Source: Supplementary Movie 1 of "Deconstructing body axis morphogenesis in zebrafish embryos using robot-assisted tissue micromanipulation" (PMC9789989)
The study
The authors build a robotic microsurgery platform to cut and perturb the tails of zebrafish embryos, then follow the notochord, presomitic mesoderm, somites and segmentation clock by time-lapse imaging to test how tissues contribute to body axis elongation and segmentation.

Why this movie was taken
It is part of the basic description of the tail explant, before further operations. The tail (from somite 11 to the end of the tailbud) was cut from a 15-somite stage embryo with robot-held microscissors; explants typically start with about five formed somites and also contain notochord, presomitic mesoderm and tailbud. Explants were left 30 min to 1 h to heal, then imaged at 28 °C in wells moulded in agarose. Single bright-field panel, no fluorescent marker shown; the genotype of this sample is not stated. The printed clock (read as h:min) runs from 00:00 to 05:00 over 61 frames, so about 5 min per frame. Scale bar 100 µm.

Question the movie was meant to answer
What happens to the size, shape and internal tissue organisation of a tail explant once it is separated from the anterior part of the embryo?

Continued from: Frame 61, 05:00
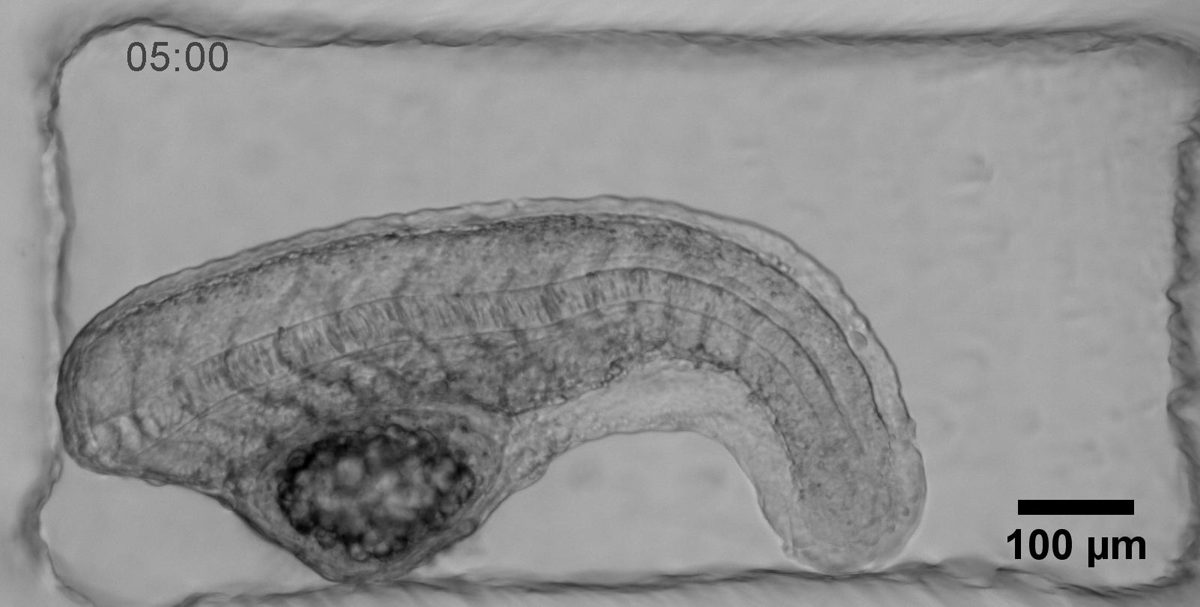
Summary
The isolated zebrafish tail keeps building its axis for five hours without head or trunk. Its mesoderm goes on splitting into somites, its notochord matures from the cut end tailward, and tissue behind the segmented blocks extends most. At 00:00 the explant is a compact, bent bean about 460 µm long, with the notochord lost toward a broad tailbud. Early lengthening probably includes relaxation of the bend. By 00:45 somite blocks and clefts stand out, and three more boundaries follow by 01:55, about one per 25 minutes. From about 02:05 skin lifts from the axis as a probable fin fold, and by 02:45 the tail tip projects and the notochord shows conspicuous cross-banding. At 03:25 the tail pivots on its bulging inclusion and the tip meets the well wall. By 04:05–04:45 banding and at least three further clefts reach around the bend. Rounded compartments at the notochord's cut tip, small from about 01:15, form a clear row by 04:45 and persist. From about 04:25 the cut end rests on the well wall while the tailbud keeps moving. At 05:00 the explant spans about 750 µm end to end, roughly 60% more, with tissues still in order.

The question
The separated tail elongates, narrows posteriorly, partly unbends, and keeps its tissue organisation. Its free end thins from about 200 to about 130 µm deep, so tissue is at least partly redistributed lengthwise, in keeping with the narrowing and compaction described for intact presomitic mesoderm (PMC7612712). Landmarks followed from 02:05 to 05:00 show where: the already segmented stretch and the anterior notochord lengthen by only about 5–6%, whereas tissue from the later clefts to the tail tip lengthens by about 40%. The anterior bend opens at the same time, so end-to-end length mixes extension with straightening. Wall contact after about 03:25 probably influences curvature. Internal organisation is answered partly: at least six boundaries become visible after 00:45, at the expected pace until 01:55, but focus prevents a reliable count later. The movie cannot show whether volume grows, which cell behaviours drive extension, or how an intact tail would compare.

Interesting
First, the notochord's rounded compartments appear beside the cut and persist. They could be normal anterior-first vacuoles or wound swelling. An older explant from the same study has large clear cells there grading into a banded stack, which favours vacuoles; confidence is moderate, because those cells also lie beside a cut. Imaging a vacuole-membrane reporter in explants cut at different axial levels would show whether they follow cell age or the wound.

Second, rounded ventral cells become a string between axis and clear ventral tissue (02:05–04:05). They may be blood or vessel precursors organising without circulation, though dying cells or yolk fragments remain possible; confidence is low to moderate. Gata1 and kdrl reporters plus a cell-death dye would separate these.

Third, skin lifts around the tail into a clear rim (02:05–05:00), near the age when the median fin fold begins in intact embryos (PMC4482254). Fin-fold formation may therefore be local to the tail, needing no continuing anterior signals; confidence is moderate, because fluid beneath a healed epidermis could look similar. Epidermal membrane imaging with fin-fold markers, compared with stage-matched intact tails, would test it.

